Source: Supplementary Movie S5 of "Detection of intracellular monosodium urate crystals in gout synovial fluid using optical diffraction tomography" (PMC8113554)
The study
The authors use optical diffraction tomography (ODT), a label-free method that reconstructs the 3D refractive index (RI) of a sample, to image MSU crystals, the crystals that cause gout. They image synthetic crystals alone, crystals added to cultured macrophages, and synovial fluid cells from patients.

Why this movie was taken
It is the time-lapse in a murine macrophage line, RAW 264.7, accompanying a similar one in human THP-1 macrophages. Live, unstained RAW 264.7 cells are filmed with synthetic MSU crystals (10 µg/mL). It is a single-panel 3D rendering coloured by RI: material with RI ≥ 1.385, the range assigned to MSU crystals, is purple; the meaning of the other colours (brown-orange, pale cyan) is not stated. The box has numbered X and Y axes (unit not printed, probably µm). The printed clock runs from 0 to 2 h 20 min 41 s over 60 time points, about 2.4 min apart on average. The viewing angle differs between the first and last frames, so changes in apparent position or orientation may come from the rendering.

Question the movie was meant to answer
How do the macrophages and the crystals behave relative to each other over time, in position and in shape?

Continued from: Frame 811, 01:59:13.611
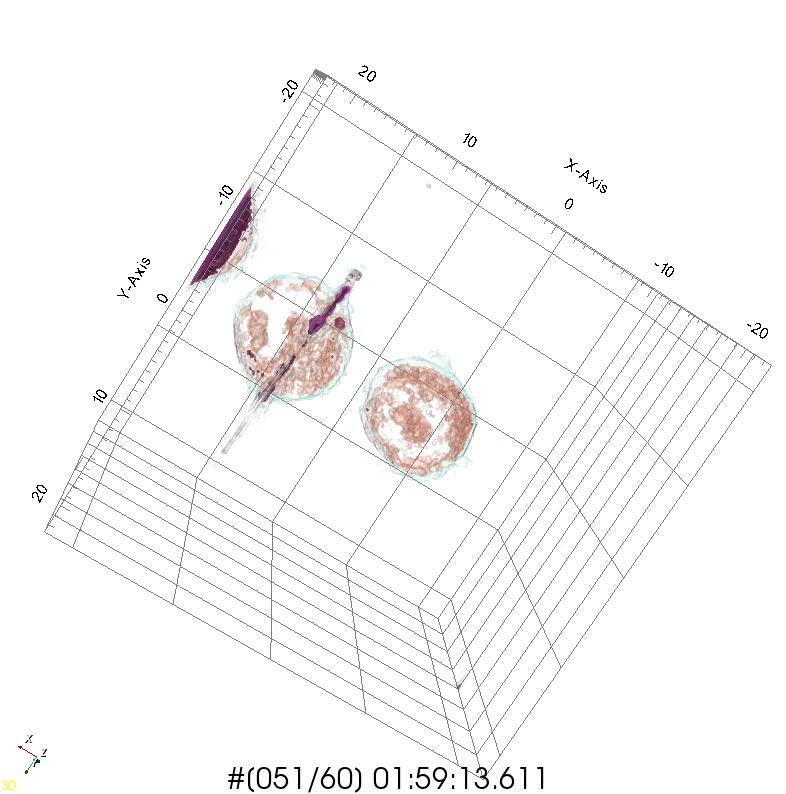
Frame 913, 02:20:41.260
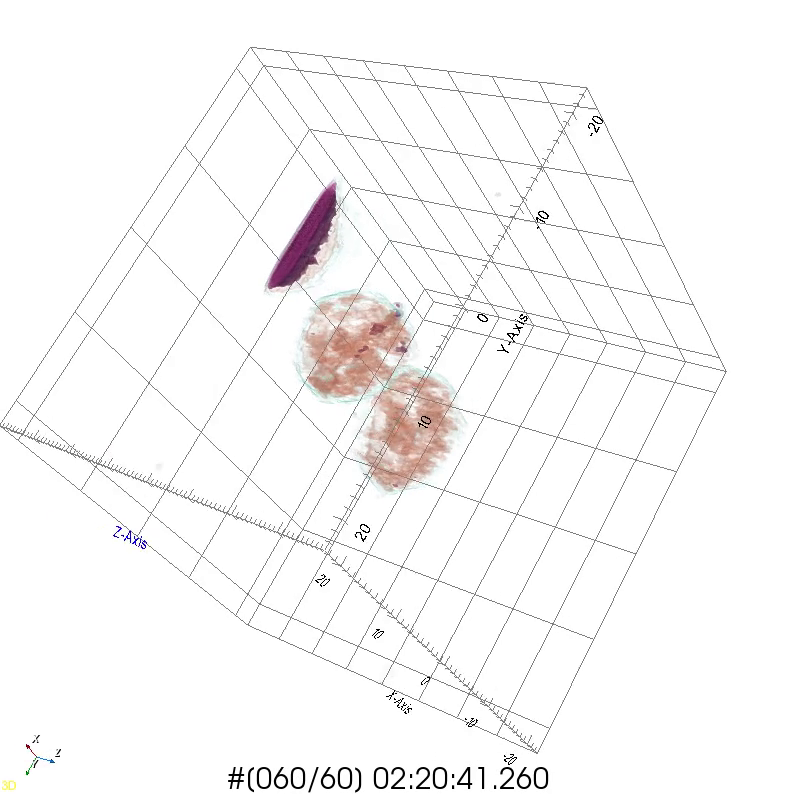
The first macrophage ends the recording still holding the needle without engulfing it completely. Between 1 h 59 min and 2 h 06 min it stretches along the shaft and is drawn into a cone at the plain end, a stronger round of tenting, while the needle slips about 3 units toward its knobbed end, leaving that end some 14 units from the cell's centre instead of about 9. By 2 h 11 min the cell has rounded up and re-centred along the shaft, restoring the earlier distance, while the needle pivots by about 20°. Repeated stretching and recoil fits membrane stuck to the crystal under intermittent cortical tension, though a crystal moving passively could also pull on the cell.

During the stretch, part of the shaft crosses the pale, probably nuclear region in projection, so the separation I described earlier was temporary. It may pass over, under or press on the nucleus.

At 2 h 18 min both needle ends still project, so its apparent shortening in the final, turned view is at least partly foreshortening, as is the cells' apparent contact. The second macrophage forms a small bulge, but does not engage the crystal. Incomplete uptake resembles frustrated phagocytosis: in other work, RAW 264.7 cells expressing Dectin-1 took in only part of fungal hyphae longer than themselves, gripping them with an actin cuff (PMC5897098). Neither cell visibly collapses.

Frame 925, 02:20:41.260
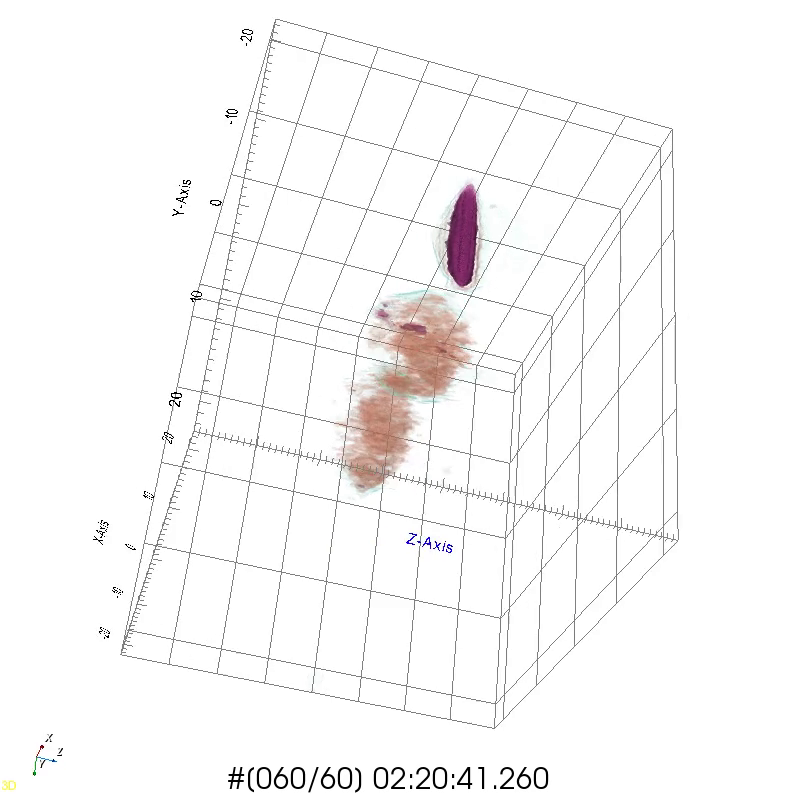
The macrophages and crystals are held at 2 h 20 min 41 s, so the turning view adds depth but no behaviour. The first macrophage ends with the needle's dense segment inside its thickness: as the cell turns through edge-on, this segment lies near mid-depth, with cytoplasm on both sides. The knobbed end, seen foreshortened, lies nearer one face, so the outer needle now slopes by roughly 20° through the layer. At 1 h 11 min the needle lay almost flat and closer to one face, so the crystal has tilted or the cell has rolled around it.

Tilting alone could bring the dense segment deeper without more wrapping. Complete uptake is excluded by the ends projecting at 2 h 18 min, but a deep groove or membrane sleeve around the mid-shaft is possible. Unlabelled membrane and blurring along depth prevent a choice.

Both cells remain thick, rounded and filled with dense cytoplasm, arguing against gross lysis. Their overlap here cannot establish cell–cell contact, and the dense edge body remains separate from the first macrophage.

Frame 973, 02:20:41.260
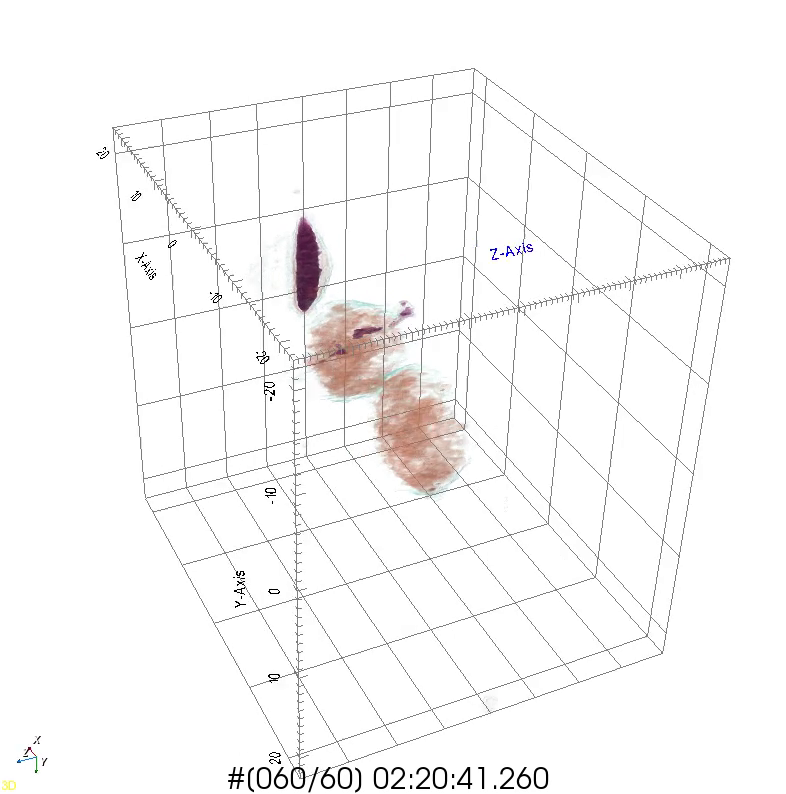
The macrophages and crystals remain at 2 h 20 min 41 s, so this turn shows their final arrangement rather than new behaviour. Face-on, the first macrophage grips the needle at its margin: the knobbed end projects outside on a thin, lower-index shaft, and the dense segment lies at the cell edge. That segment is at mid-depth but peripheral in plan, so the evidence for deeper wrapping is weak.

A faint dense line continues into the cytoplasm. Beyond the opposite margin, on the same line, only a very faint low-index streak remains, ending about 20 units from the knob. It could be the thin end of the needle, as seen projecting at 2 h 18 min and now below the crystal threshold, or a wisp of cell membrane. A groove or open sleeve spanning the cell is therefore somewhat favoured, with partial uptake still possible.

A smaller dense clump stays beside the entry site. The second macrophage is separated by a gap, and keeps a granular rim around a pale, probably nuclear zone with a compact central mass, consistent with an intact, unengaged cell.

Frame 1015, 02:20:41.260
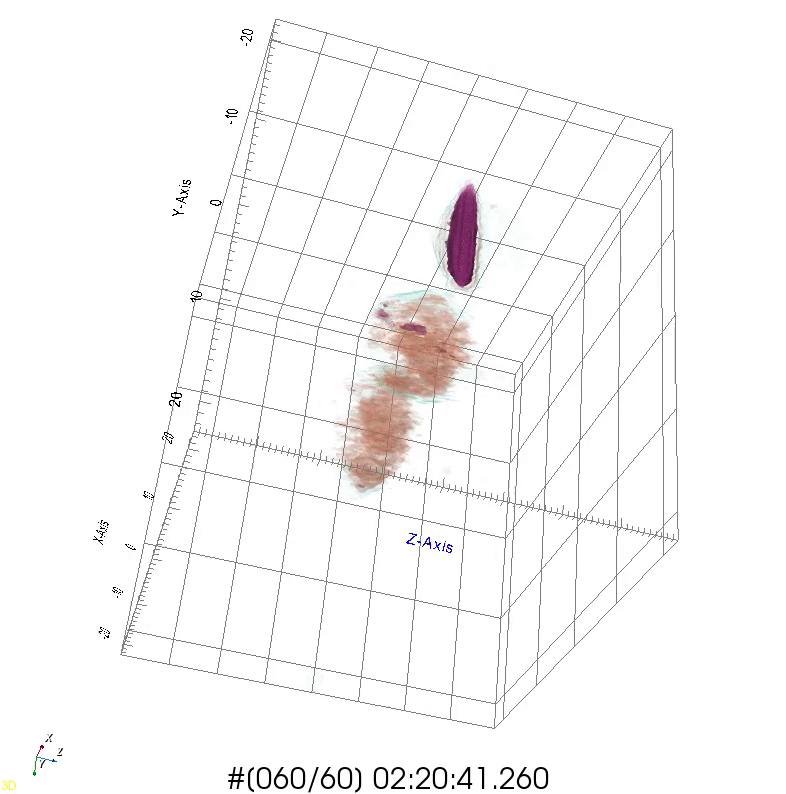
The macrophages and crystals are still held at 2 h 20 min 41 s, so this turn shows only how the first macrophage ends up arranged around its crystal. The knob, the dense segment at the margin and the faint line inside the outline fall on one straight path, face-on and from both oblique sides. They are therefore probably one needle, sloping by roughly 20° through the cell's depth and reaching past its middle, so the grip is not confined to the margin. Membrane could line a deep groove or an open sleeve around the shaft.

The clearly dense needle now spans about 15 units, little more than one cell diameter and somewhat over half its starting length. With no detached piece in view, and a very faint streak continuing the same line beyond the far margin, the rest has probably fallen below the index threshold, though breakage or dissolution cannot be excluded. The small clump at the entry site is offset from the shaft, so it is a separate particle or dense inclusion. The second macrophage and the dense edge body remain separated from the first by gaps.

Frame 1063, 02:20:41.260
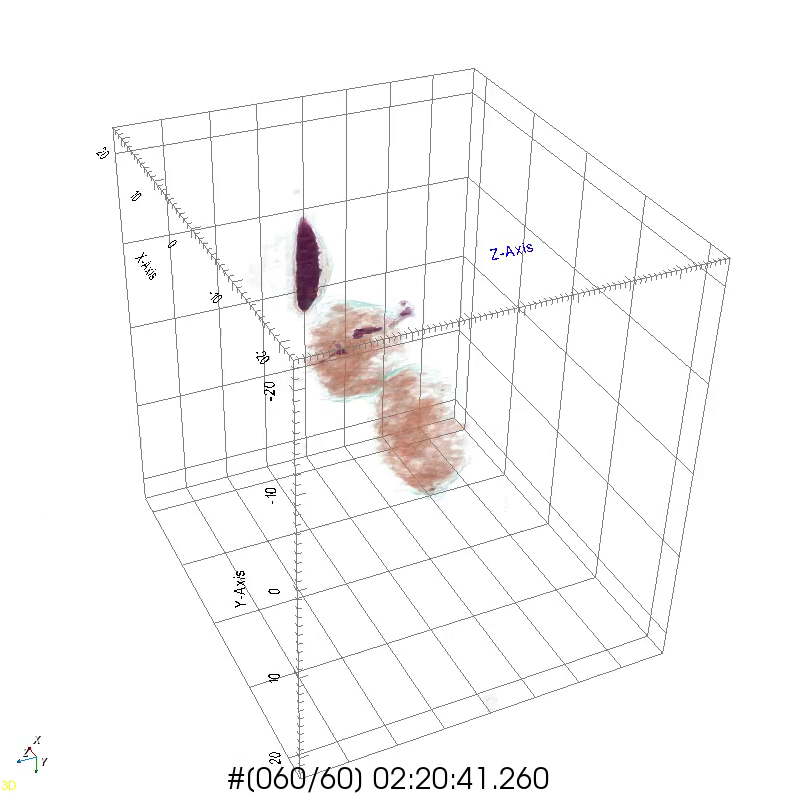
The macrophages and crystals are still held at 2 h 20 min 41 s, so this turn adds no behaviour, but it allows the two cells' interiors to be compared. Face-on, the unengaged second macrophage keeps a granular rim, a continuous pale zone and a central mass. In the first macrophage the pale zone is broken into irregular patches, and a band of dense material lies along the needle's inward path. Holding the crystal has probably displaced or deformed the nucleus and gathered cytoplasm around the shaft, although cell rotation could also change this pattern.

Faint low-index lines flank the outer shaft between the cell margin and the knob. They could be a thin cytoplasmic sleeve drawn along the crystal, or only the blurred edge of a thin needle. The entry-site clump separates from the shaft in side view, supporting a distinct particle. Full enclosure remains excluded by the projecting knob.

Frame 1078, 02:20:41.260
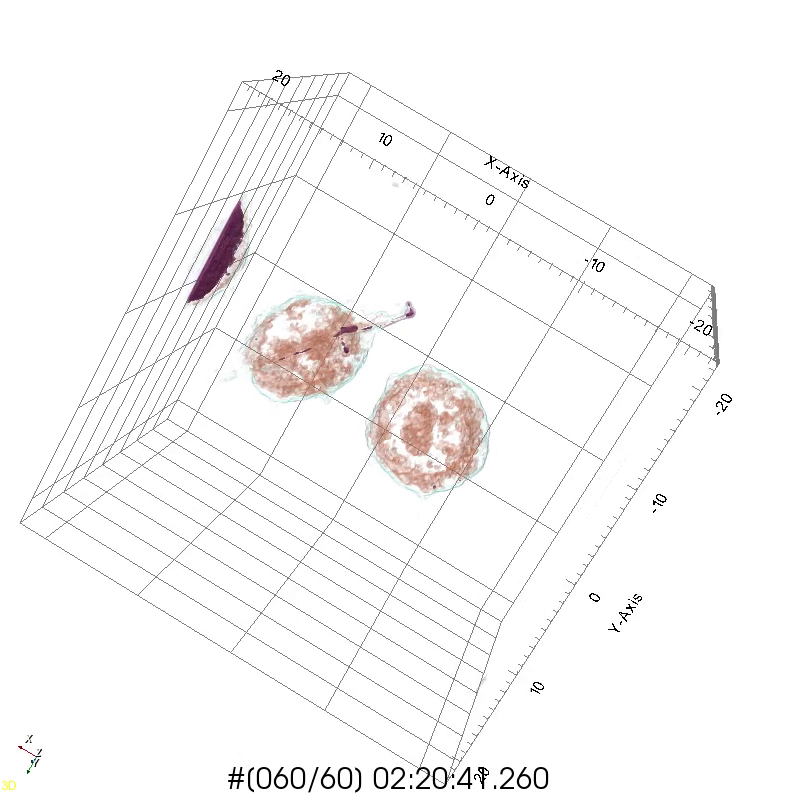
The macrophages and crystals are still held at 2 h 20 min 41 s, so this turn from side view to face-on adds arrangement, not behaviour. The small dense clump by the entry site stays inside or at the edge of the first macrophage's outline throughout, yet lies about 3 units from the shaft in depth, toward the opposite face from the knob. Face-on, a pale pocket partly surrounds it. That would fit a small crystal in a fluid-filled phagosome, but the clump lies close to the cell surface in both plan and depth, so a particle held in a surface fold is at least as likely; a lipid droplet is also possible.

The needle's dense inner line still continues the outer shaft's path and stops short of the cell's far margin, with only a very faint streak beyond it, consistent with a deep groove, an open sleeve or partial uptake. The knob stays outside, so after more than two hours engulfment is incomplete. A gap reappears between the two macrophages face-on, confirming that their apparent contact was overlap, and the second remains rounded and unengaged.

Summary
RAW 264.7 macrophages probe, bind and engulf particles using membrane receptors and actin, and MSU is known to bind cell membranes directly. Here two rounded, weakly spread cells about 12 axis units across started apart from a needle about 26 units long. By 2 min 23 s one macrophage had apparently touched its tip, with a short-lived bulge. At about 36 min the needle briefly swung into the cleft between the cells; by 50 min it lay against the second cell, and by about 62 min it bridged both. Between 1 h 09 min and 1 h 11 min it jumped 6 to 7 units lengthwise, and the first cell then held about its inner third, near the cell periphery. Between 1 h 14 min and 1 h 23 min it slid about another 11 units until both ends projected. It then kept its place in the cell until about 1 h 59 min, while cell and needle shifted together and the needle pivoted by about 27°. By 2 h 06 min it had slipped about 3 units back toward its knobbed end and the cell was drawn into a cone; by 2 h 11 min the cell had rounded and re-centred. At 2 h 20 min the knobbed end was still outside. The second cell stayed mostly round, and neither visibly collapsed. Adhesion plus intermittent cortical tension probably explains this, with passive crystal movement as the alternative.

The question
The movie answers this partly. For position, it is clear that a separated cell and needle (0 min) become persistently associated, with the needle sliding (1 h 09 min to 1 h 23 min), then moving with the cell and pivoting. For shape, the engaged macrophage bulges and stretches reversibly, whereas the needle stays straight. Complete engulfment of the needle is excluded by its projecting end in the final face-on view. Partial uptake versus a surface groove or open sleeve is unresolved even with the rotations at 1 h 11 min and 2 h 20 min, because membrane is unlabelled and depth resolution is poor. Who moves whom is also unresolved. With one engaged cell, no crystal-free control and no injury marker, the movie cannot generalise or establish harm.

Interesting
First, the needle slides right through the engaged cell at about 1.2 units per minute, stops, and later slips back as the cell tents and recoils. This could mean a membrane-bound crystal under fluctuating actomyosin tension. In other work, RAW 264.7 cells expressing Dectin-1 held over-long fungal hyphae in tubular, unsealed phagosomes with an actin cuff stable for at least 90 min (PMC5897098); a similar open sleeve here is only a guess. I am fairly confident of the motion, less so of the cause. Imaging membrane and F-actin, with latrunculin, blebbistatin or Syk inhibition and a crystal-only drift control, would test it.

Second, the pale, probably nuclear zone is broken into patches in the engaged cell but remains continuous in its neighbour at the end. The needle may displace or indent the nucleus, or the cell may simply have rotated. Confidence is low to moderate; a live nuclear dye with confocal imaging would help.

Third, the clearly dense needle ends at a little over half its starting length, with its inner part faint. Index thresholding is likeliest, since both ends projected at 2 h 18 min and a very faint streak still continues its line beyond the far margin at 2 h 20 min, but dissolution or breakage is possible. Confidence in any real loss is low. Re-rendering at lower thresholds, polarised light and a lysosomal pH probe could distinguish these.

